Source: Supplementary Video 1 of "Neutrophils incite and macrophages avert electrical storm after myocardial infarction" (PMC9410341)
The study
The authors induce myocardial infarction in mice by permanently ligating the left coronary artery, and test how neutrophils and macrophages influence ventricular arrhythmia in the first day afterwards.

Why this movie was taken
It belongs to the part on where neutrophils sit relative to heart muscle activity. The heart is from a Myh6-GCaMP8 mouse, whose cardiomyocytes express a calcium sensor (green, brighter when cytosolic calcium rises, normally in systole). Anti-Ly6G-AF647 antibody, injected before the infarct, labels neutrophils (taken to be the magenta channel; the frames carry no colour key). The heart was excised about 3 h after infarction, Langendorff-perfused, still beating and paced at 8 Hz. Confocal, ECG-gated imaging focused on the infarct border zone; the methods describe frames as covering the same portion of the cardiac cycle. Single panel; the printed clock runs from 0 to 5130 ms. Scale bar 100 µm.

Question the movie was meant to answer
How does the calcium signal of individual cardiomyocytes behave over time compared with their neighbours, and where are neutrophils relative to them?

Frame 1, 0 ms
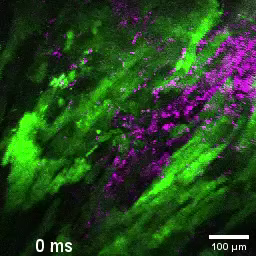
The border zone of this three-hour-old infarct brings surviving heart muscle up against injured muscle and arriving neutrophils. In healthy myocardium, gap junctions carry each paced action potential from cell to cell. L-type calcium entry then triggers release from the sarcoplasmic reticulum, the myofilaments contract, and SERCA and the sodium-calcium exchanger clear the calcium before the next beat, here every 125 ms. Because imaging is gated to one part of the cardiac cycle, a well-coupled cell should give a similar GCaMP8 signal in each frame. A cell that drifts, alternates or fires out of step with its neighbours would point to faulty calcium handling or coupling, a possible substrate for arrhythmia.

At this moment calcium signal is already uneven: a few myocytes and bundles are intensely bright beside parallel fibres that are dim or nearly dark. The bright cells may be in a transient or may be overloaded with calcium, as ischaemic myocytes can be; one frame cannot separate these, and sensor level or depth could also contribute. Ly6G-labelled neutrophils gather densely in a band running along the fibres, largely where myocyte signal is weak, with some abutting bright cells. They have probably entered through local vessels, but this frame shows only proximity, not an effect on the muscle.

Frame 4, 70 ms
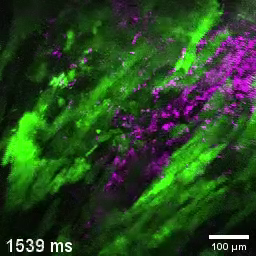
Over these 1.5 s, about twelve paced beats by the printed clock, most of the border zone held a steady pattern, but one small site is losing its calcium signal. A spot about 20 µm across, roughly one myocyte's width and tucked among the Ly6G-labelled neutrophils, starts bright and dims sample by sample until about half of its excess GCaMP8 signal has gone. The neutrophil signal around it barely changes, so movement is an unlikely cause. A normal mouse transient clears within one 125 ms beat, so if gating holds, this cell or cell end is probably removing calcium slowly, as energy-starved SERCA would.

Elsewhere the same myocytes and bundles stay bright and their parallel neighbours stay dim. For the bright cells gating leaves two explanations: a regular transient caught at the same phase each time, or calcium that stays high throughout the cycle. Frames come about 513 ms apart, close to four beats, so a strict every-other-beat alternation could be missed.

The neutrophils keep their places along the weakly signalling fibres. Crawling neutrophils typically cover micrometres per minute, so no visible migration is expected. Their persistence under perfusion suggests that they are adherent, trapped in vessels or already in the tissue.

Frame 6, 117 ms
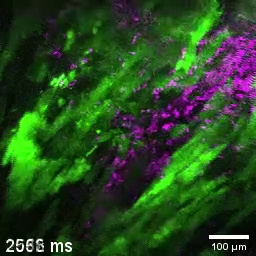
Most of the border zone remains in the same steady state for another second, about eight paced beats, while the small spot among the neutrophils goes on losing calcium signal. Its GCaMP8 signal is now well below its starting level and fading more gently. The decline has lasted over 2 s without reversal, which fits slow calcium removal better than a passing wave, which would cross so small a site in a fraction of a second. The brightest myocytes keep their signal and their dim neighbours do not light up, so the change is confined. Near-saturated signal could still hide modest changes in the brightest cells.

Muscle and neutrophils also return to nearly the same positions in each frame, within about 1 µm. That fits a regular contraction cycle caught at one phase, although tissue that barely contracts would look similar, so it does not prove that the dim or bright fibres are beating normally.

The Ly6G-labelled neutrophils hold their places, including those beside the bright myocyte at the edge of their dense band. That myocyte's signal stays steady, so contact brings no visible calcium change there on this timescale.

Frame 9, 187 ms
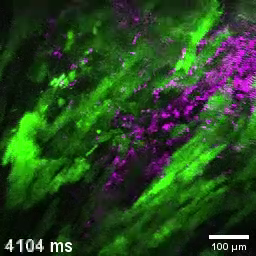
A larger myocyte region in the border zone has now broken from its neighbours, its cytosolic calcium apparently rising while most surrounding muscle stays unchanged. GCaMP8 signal in a patch about 50 µm long, lying along the fibres against the Ly6G-labelled neutrophil band, is still dim at about 3.1 s, then rises by about half within one half-second sampling step and remains bright at 4.1 s. A fainter rise appears at its margin, but the adjoining bundle keeps its earlier level, so this is a local change rather than a tissue-wide shift in cardiac phase. The small spot beyond its end, almost in line with the fibres, stays dim and does not rise with it.

The patch probably reflects spontaneous sarcoplasmic reticulum release in a calcium-loaded cell, or transients that have become larger or slipped to a different phase of the beat. Half-second sampling cannot separate sustained elevation from repeated transients. Its confinement could mean poor coupling, or a calcium rise too weak to trigger neighbouring cells.

Neutrophils beside the patch do not visibly move. In other work, neutrophil-derived oxidants disturb myocyte calcium handling, but many neutrophil-adjacent fibres remain unchanged here, so proximity alone does not establish cause.

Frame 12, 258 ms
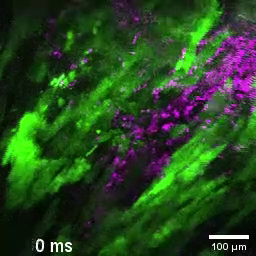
The larger myocyte region that broke from its neighbours now loses its raised calcium signal, so the rise was reversible, and as it falls the small spot beyond its end lights up. The patch's GCaMP8 signal is bright at 4.1 s, partly faded at 4.6 s and back to its dim level at 5.1 s, a decline spanning up to about a second, or eight paced beats. The spot is still dim at 4.6 s and bright by 5.1 s, as bright as when the recording began. The clock then returns to 0 ms because the movie loops, so this last frame is the starting state again and not further recovery.

The patch's recovery argues against irreversible calcium overload. SERCA and the sodium-calcium exchanger probably cleared a spontaneous release or a run of abnormal transients. Alternatively, each site may be drifting into and out of the sampled phase.

The spot rises about 1.5 s after the patch, far too late for electrical spread, and the adjoining bundle keeps its signal throughout. Neighbouring Ly6G-labelled neutrophils stay in place during both changes, so their position alone does not explain the timing.

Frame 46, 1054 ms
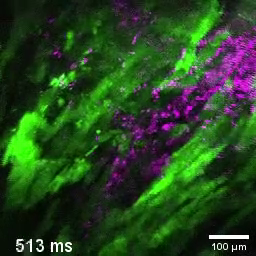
No new biology was recorded over this interval. The same 5.13 s of border zone has been replayed, so the rise seen again in the patch beside the neutrophil band is the original event and not a second or rhythmic one. The recording therefore holds one patch episode in about 41 paced beats, too few to say how often it recurs.

The episode's length is informative. The patch's GCaMP8 signal is high in samples at 3.6 and 4.1 s and partly raised at 4.6 s. One spontaneous sarcoplasmic reticulum release is a less likely source, because in healthy myocytes calcium from a single release usually clears within a few hundred milliseconds. Repeated releases, mistimed beats drifting through the gated phase, or slow clearance in an energy-starved cell fit better.

The patch, about 50 µm along the fibres and 35 µm across, is short and broad for one mouse myocyte. It may be parts of two cells lying side by side, or a partly hypercontracted one. The small spot beyond its end again brightens as the patch fades, then starts its slow decline. The neighbouring bundle and the neutrophils stay as before.

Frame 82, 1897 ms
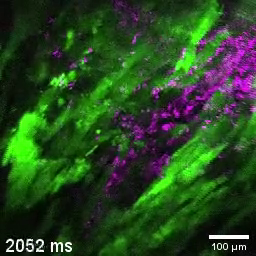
The border zone shows no new activity, because the printed clock is again replaying the same 5.13 s. At 2.05 s the patch beside the neutrophil band is in its dim state before the episode, so its repeated brightening is not evidence of rhythmic firing.

The patch keeps a weak GCaMP8 signal when dim and brightens largely within the same outline, while adjoining fibres and Ly6G-labelled neutrophils hold their places. This favours a real calcium rise in sensor-expressing muscle over a cell moving into focus.

One caution about timing: 513 ms is about 4.1 beats at the stated 8 Hz. If gating was imperfect, sampling could slip some 13 ms per frame and pass through one whole beat in about 4.9 s. The small spot beyond the patch, which jumps up in one sample, fades over several seconds and is bright again at 5.13 s, has the shape expected of one paced transient slowed down in this way. The patch and spot might then be cycling muscle, and the steady neighbours the abnormal cells. The stated gating and the lack of visible contraction argue against this, though weakly contracting tissue would also stay still.

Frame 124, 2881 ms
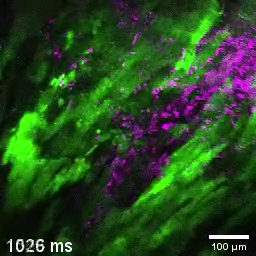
The border zone did nothing new here: the same 5.13 s recording has replayed, and at about 1.03 s on the printed clock the patch beside the neutrophil band is again in its dim state, about 2.5 s before its single rise. Bright bundles, dim fibres and Ly6G-labelled neutrophils look as they did before.

The patch's calcium signal rises within one sample, then fades over two. Quick release followed by slower removal by SERCA and the sodium-calcium exchanger would produce that asymmetry, but so would an ordinary transient sampled by slipping gating, so the shape does not decide between them.

The small myocyte spot just beyond the patch is brighter now than at 2.05 s, because it is caught earlier in its slow decline. It shares the patch's fast rise but takes several seconds rather than one to fade, so calcium is being handled differently at the two sites. As the spot is already fading before the patch rises, its fade is not a consequence of the patch's episode.

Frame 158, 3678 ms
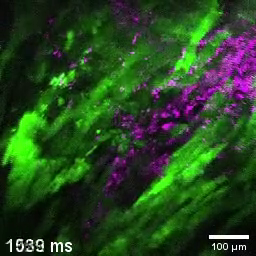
The border zone shows no new activity: the same 5.13 s has replayed many times, and at about 1.54 s on the printed clock the patch beside the neutrophil band is dim again, before its one rise, with a GCaMP8 signal no different from that at 1.03 s. The small spot beyond it has meanwhile lost about half of its raised signal. The bright bundles, weakly signalling fibres and Ly6G-labelled neutrophils keep their arrangement.

The patch's isolation still matters for arrhythmia. In other work, well-coupled neighbours act as an electrical sink for a few misbehaving myocytes, so many cells must usually release calcium together to launch an extra beat (PMC13351706). Ischaemic uncoupling weakens that protection, but it also hinders spread. If this was a spontaneous calcium rise, the steady adjoining bundle fits a local event that did not visibly recruit other muscle. GCaMP8 does not report voltage, so a small local depolarisation could have gone unseen.

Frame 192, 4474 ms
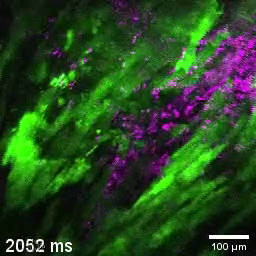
The border zone shows no new activity: the same 5.13 s has replayed, and at 2.05 s on the printed clock the patch beside the neutrophil band is dim, about 1.5 s before its one rise. The bright bundles, weakly signalling fibres and Ly6G-labelled neutrophils are unchanged.

The small myocyte spot just beyond the patch follows its own course. Its GCaMP8 signal is strongest at 5.13 s and 0 ms, has lost about half of its excess by 1.5 s, and is lowest at about 4.1 to 4.6 s, when the patch is bright or fading. The neutrophil signal over it changes far less, which points to calcium rather than movement.

The spot is about 20 µm across and its centre lies some 50 µm from the patch's centre, nearly in line with the fibres. Together they span about 90 µm, close to one mouse myocyte's length. They could be end-to-end neighbours that are poorly coupled, or two ends of one injured cell releasing and clearing calcium out of step. Its early signal comes before the patch's rise, so the patch cannot have started it. Both sites abut neutrophils, which remains an association only.

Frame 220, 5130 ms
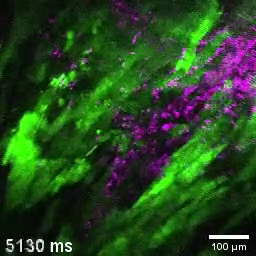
As the recorded episode ends, the patch beside the neutrophil band loses its raised calcium while the small myocyte spot just beyond it gains signal. The interval is again a replay, but the order is clear. The patch is bright at 3.6 and 4.1 s and partly faded at 4.6 s. By 5.13 s it is dim and the spot, which had faded steadily to its lowest level, is bright. The spot's change is real, although coarse compression leaves the outlines uncertain.

The two sites lie about 50 µm apart centre to centre, and the spot lags the patch's rise by about 1.5 s. Electrical conduction would cross that gap in about a millisecond. Calcium waves in injured rat myocytes, at about 118 µm/s, would take under half a second, and in that work they did not pass to neighbouring cells (PMC9842683). Simple spread is therefore unlikely. If gating holds, separate episodes in calcium-stressed muscle probably fit better, whether in poorly coupled neighbours or at two ends of one cell.

Adjoining bundles and Ly6G-labelled neutrophils stay unchanged. The movie thus shows local calcium irregularity beside neutrophils, but neither an arrhythmia nor a neutrophil effect.

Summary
In the border zone of a three-hour-old infarct, surviving myocytes lie beside weakly signalling muscle and dense Ly6G-labelled neutrophils. In healthy paced heart, gap junctions synchronise cells, and each action potential triggers sarcoplasmic reticulum calcium release, followed by clearance before the next beat. Gated imaging should then give each cell a steady GCaMP8 signal.

Most muscle did stay steady across the 5.13 s on the printed clock, with bright and dim fibres keeping their differences. Two sites beside the neutrophil band did not. One patch, about 50 µm along the fibres and 35 µm across, was dim until about 3.1 s, bright at 3.6 and 4.1 s, partly faded at 4.6 s and dim by 5.13 s. A spot about 20 µm across, just beyond its end, was bright at 0 ms, lost about half of its excess by 1.5 s, was lowest at about 4.1 to 4.6 s and was bright again at 5.13 s. Neutrophils did not visibly move. The kymograph's repeated flashes come one per replay of the same recording, so they show one patch episode and not a rhythm. Local calcium irregularity probably reflects faulty handling or weak coupling.

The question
The movie answers this partly. The 4104 ms printed-clock frame (labelled 187 ms) shows the patch's calcium signal raised while the adjoining bundle is unchanged; frames at 0, 513, 1539 and 5130 ms show it low. The patch therefore departs from its neighbours, reversibly, for about 1 to 1.5 s, and the spot departs from them on a slower course. Neutrophils border both closely, but they also border many steady fibres, so the movie shows proximity and not cause. Sampling every 513 ms cannot resolve individual 125 ms beats or separate sustained calcium elevation from repeated or mistimed transients. If gating slipped by 13 ms per frame, patch and spot could even be normally cycling muscle; the spot's quick rise, slow fall and return after about 5 s would fit this. Muscle in the study's companion recording stays steady for 100 s at similar sampling, which weakly favours sound gating. Voltage, arrhythmia and a neutrophil-free comparison are absent.

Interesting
The small spot, about 50 µm from the patch and nearly in line with the fibres, varies out of step with it. This could mean independently unstable, poorly coupled myocytes, or, since both span about 90 µm, two ends of one injured cell. I have good confidence that the signal changes, but low confidence in its cause. Fast line scans of uncompressed data, with a membrane-voltage dye and connexin-43 staining, would test it.

The brightest myocytes stay bright throughout, some with abrupt ends beside dark tissue. They could hold high diastolic calcium, or simply be sampled at peak, express more sensor or lie nearer the surface. The steadiness is clear, though saturation may hide modest changes; overload is a guess. Ungated imaging with a ratiometric calcium sensor and a membrane-integrity dye would separate these.

Neutrophils form rows along the fibres, as capillaries do, and stay put under perfusion. They may be plugging microvessels and worsening local ischaemia. The alignment is clear, but the intravascular position is uncertain, and five seconds is too short to judge migration. A lumen dye with longer imaging, then neutrophil depletion, would test it.

